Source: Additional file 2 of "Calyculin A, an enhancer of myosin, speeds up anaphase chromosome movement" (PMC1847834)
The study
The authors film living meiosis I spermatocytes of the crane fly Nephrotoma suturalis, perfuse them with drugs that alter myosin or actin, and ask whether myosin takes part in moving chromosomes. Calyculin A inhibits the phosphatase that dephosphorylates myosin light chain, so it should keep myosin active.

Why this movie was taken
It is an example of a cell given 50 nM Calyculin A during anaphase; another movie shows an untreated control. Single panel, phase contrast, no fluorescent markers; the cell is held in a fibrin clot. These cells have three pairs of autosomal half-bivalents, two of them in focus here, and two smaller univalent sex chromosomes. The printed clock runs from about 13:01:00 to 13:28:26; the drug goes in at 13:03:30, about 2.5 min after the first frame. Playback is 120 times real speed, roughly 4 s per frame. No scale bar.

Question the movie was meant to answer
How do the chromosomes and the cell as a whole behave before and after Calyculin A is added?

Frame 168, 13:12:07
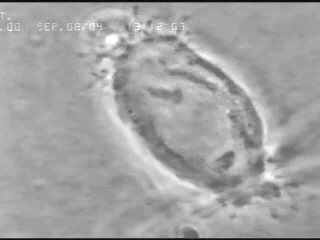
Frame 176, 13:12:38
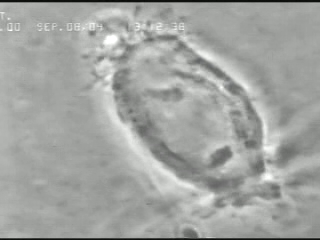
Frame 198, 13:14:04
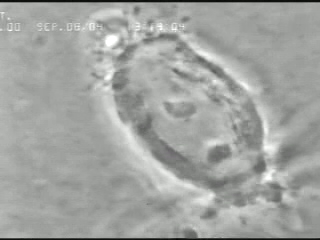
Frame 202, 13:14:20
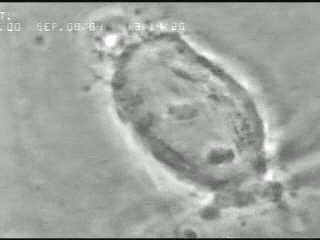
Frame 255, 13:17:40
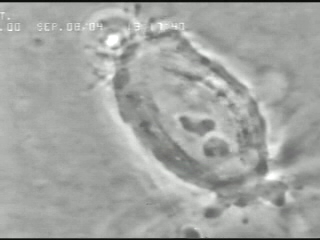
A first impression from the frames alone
The two sets bow toward each other as near mirror images, with horns trailing poleward. The notes describe the V only in the upper set. At frame 215 the lower set is also arched, convex toward the equator with a notch on its poleward side, while the upper crescent is convex toward the lower set with two dense horns pointing to its own pole. This paired shape is what objects pulled at their middles or arms and held back at their poleward points would make. Inference: kinetochore fibres may still be attached and under load at both sets while a backward pull wins, so the return need not mean the fibres have let go. Two neighbouring half-bivalents overlapping in projection could give a similar outline.

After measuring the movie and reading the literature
Returning chromosome groups bow toward the cell's middle
In one drug-treated dividing fly sperm-mother cell, the upper group of chromosomes moves back from its pole as a clear V pointing toward the middle, while the lower group is only weakly arched; whether the poles still pull on them cannot be seen here, but experiments published in 2021 say they do.

After Calyculin A, the half-bivalents of this crane-fly spermatocyte reach the poles, gather, and come back. The first reader saw both groups bow toward each other as near mirror images and inferred that kinetochore fibres may still pull on them. The tests that would settle this, kinetochore labels, optical sections or a cut fibre, cannot be run on this movie, and the mirror claim failed the test that could.

The upper bow is real. The group is a nearly straight bar until about frame 180, and its sagitta reaches 7 pixels by 196 and stays at 6-9 to 250 at every threshold. It forms before the refocus at 198-201, and drift is under a pixel. Its notch is at least 5 pixels deep in 57 of 60 frames. The lower arch is shallow: bowed by more than a pixel in 55 of 60 frames, but with a clear poleward notch in only 18. Mirror overlap is no better than with an ellipse, and the V points 36-42° off the spindle axis. The two groups bow in opposite senses; no more than that is shown.

At 268-286 the upper group comes apart into a rod and a lobe, so the V is several half-bivalents side by side. Both bows are deeper when the return is faster (rho 0.58 and -0.56). That fits ends held back under load, but drag on trailing ends predicts the same, and the evidence is about six phases of one cell. In the one control cell, chromosomes near a pole form carets with the reverse polarity, as expected if kinetochores lead normally and arms lead here. Neither other movie contains a return, so repetition is untestable.

The source paper already reports grouped, arm-led, non-rotating return; its figures plot distance, not shape. It assumes that attachment to the pole is lost or reduced. The same laboratory later tested this in the same species and drug: chromosomes sometimes fused into masses led by protruding telomere ends, and cutting the interzone stopped the return in eight of eight cells and sent chromosomes to their original poles in six, so poleward forces were still acting (PMC8218814). A 2025 paper describes kinetochores dragged behind.

The reader's mechanical idea is probably right in substance, but its support is that published work. What remains new is an outline in one cell, half of it marginal.

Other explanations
1. Geometry or drag without attachment: adjacent half-bivalents meet at the arm ends, splay behind and are dragged through the cytoplasm. For: separate pieces at 268-286; a depth-speed link is expected from drag too; V set early. Against: nothing decisive here. About 50%; overlaps the best explanation.
2. Lower notch only: projection, tilt or a gap between two lobes. For: above 0.2 in 18 of 60 frames, fades at 236-251, returns. Against: no frame-to-frame jump between 201 and 306; not linked to sharper focus. About 40%.
3. Pole attachment lost, the source paper's assumption. For: peeling kinetochore microtubules in Fig. 6B, early anaphase. Against: 6 of 8 cells went back to their poles after interzone cutting. About 20% as complete loss.
4. Kinetochores at the leading apex. Against: paper reports arms leading without rotation; not checkable in these pixels. Under 10%.
5. Drift or refocus makes the upper V: excluded.

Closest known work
PMC8218814 (Forer lab 2021; opened). Same: same species and drug; chromosomes at the poles sometimes fuse into one or two masses that move back led by protruding telomere ends; cutting the interzone stopped the return in 8 of 8 cells and sent chromosomes to their original poles in 6, 'indicating that poleward forces were still acting'. That is the reader's inference, tested directly. Its discussion says tethers win after pole-directed forces weaken. Differs: no measured V/arch outline or depth-speed link in the passages read. 
PMC1847834 (source, opened): grouped, arm-led return; assumes pole attachment lost. 
PMC13340505 (opened): telomeres lead, 'dragging the kinetochores behind them'. 
PMC7405647, PMC10435969: search results only, not opened. 
Left as new: only the outline of one clump in one cell and its loose link with speed.

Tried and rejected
Free-axis sagitta for the lower set: unreliable, axis flips and debris joins the mask (a check failed), so fixed axes and a notch scan were used. Mirror overlap: did not beat an ellipse. Darkness along the V: no steady gap before 268. Sharper focus as cause of the lower notch: correlation has the opposite sign. My first spindle axis was an assumed 45°; an estimate from partner positions gives 55° and the V is still 36-42° off. Depth-speed correlation: kept only as suggestive. No scale bar, so speeds stay in pixels. Searches on tether phosphorylation and on pole/tether tension gave no closer paper.

